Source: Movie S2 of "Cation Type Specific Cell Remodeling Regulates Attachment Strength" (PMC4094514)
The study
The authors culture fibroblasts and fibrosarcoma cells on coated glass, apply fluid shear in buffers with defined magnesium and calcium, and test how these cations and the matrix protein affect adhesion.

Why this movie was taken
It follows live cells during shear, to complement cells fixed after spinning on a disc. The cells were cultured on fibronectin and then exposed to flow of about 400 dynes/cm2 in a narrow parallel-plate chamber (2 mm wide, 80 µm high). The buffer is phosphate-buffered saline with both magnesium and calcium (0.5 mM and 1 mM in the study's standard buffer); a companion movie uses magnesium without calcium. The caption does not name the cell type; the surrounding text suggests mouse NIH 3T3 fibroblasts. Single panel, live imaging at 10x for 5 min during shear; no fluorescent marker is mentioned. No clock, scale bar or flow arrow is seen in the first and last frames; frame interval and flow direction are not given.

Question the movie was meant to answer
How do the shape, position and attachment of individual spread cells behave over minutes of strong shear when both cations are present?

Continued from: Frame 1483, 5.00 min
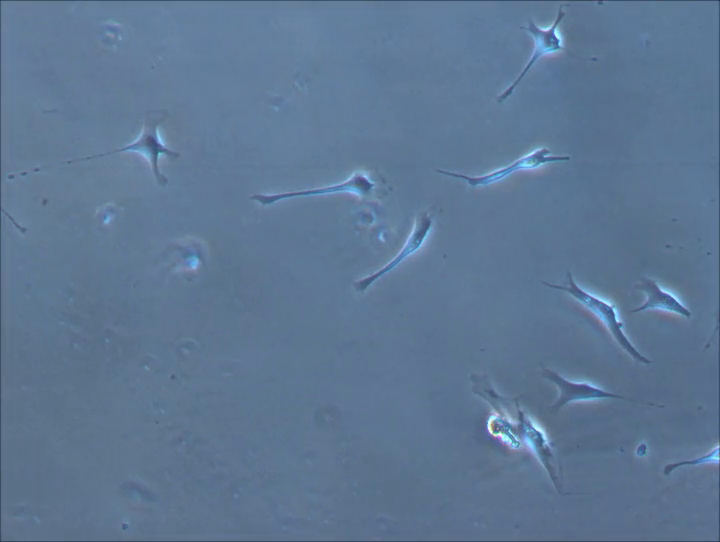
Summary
Fibroblasts probably resist flow through integrin adhesions that grip fibronectin, need divalent cations and connect to contractile actin. How much load each cell can bear should depend on how many anchors share it. Slimming starts within the first minute, and cells then fail one by one. One spindle narrows, frees its upper end at 1.44 min, swings downstream about its lower tip and is gone by 1.47 min. The rounded cell stretches downstream until it hangs on its neck, leaving by 3.11 min. A long cell loses its upper anchor, swings over its triangular neighbour at 3.59 min and is gone by 3.60 min. The short curved cell releases at 3.72–3.73 min. After a quiet spell, the short spurred cell leaves by 4.45 min and the teardrop-shaped cell by 4.69 min, about two minutes after losing its arm. Two processes entering from the borders also disappear (about 1.91 and 3.31 min). Faint residues remain at the first of these and at one former arm of the short spurred cell. Ten followed cells remain at 5.00 min, most slimmer and more phase-bright.

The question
With both cations present, most spread cells keep their position and orientation, but many slim between fixed anchors. Six of sixteen detach, singly, each in a final release of about a second or two, often after slow narrowing or loss of one anchor. Spurs, freed arms and the swinging spindle all point downstream, but the attached population does not align with the flow. The frames at 0.00 and 5.00 min show slimming and losses; 1.31 min shows a spindle narrowing before release, 2.70 min an anchor lost without detachment, and 3.72 min a release. The movie answers this clearly for position and whole-cell loss, and partly for shape and attachment, because adhesions are unseen. In the companion movie with magnesium alone, far more cells come to lie along the flow, several trail long strands, and many leave, which suggests weaker anchorage without calcium. That is one movie of a denser field with more rounded cells at its start, so it is only a hint.

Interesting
First, the long-tailed cell's thin tail carries three swellings near its far end from the start. The thread between them thins from about 1.7 min and is almost undetectable by 2.9 min, leaving separate dots that do not move, while the tail nearer the body stays continuous. The swellings may mark adhesions, with the thread between draining or stretching as cortical actin weakens. I am fairly sure of the thinning, unsure of the cause. Membrane and actin labels, with a no-flow control, would test it.

Second, most survivors lose about a third or more of their dark, spread area, yet the triangular cell near the granular one keeps nearly all of its area past 4 min. This could be actomyosin contraction, passive loss of margins or a response to buffer without serum. That one cell in the same field hardly changes argues against focus alone. Myosin inhibition under flow, and the same buffer without flow, would separate these.

Third, freed edges become rods or strands that can stop lengthening: the short spurred cell's strand stays at constant length from about 3.9 min until the cell leaves. The long spindle's rod slows but had not clearly stopped by the end. Drag may be balanced by membrane tension and cortical actin. I am moderately sure drag pulls them out. Reversing flow and labelling actin would distinguish this from active protrusion.

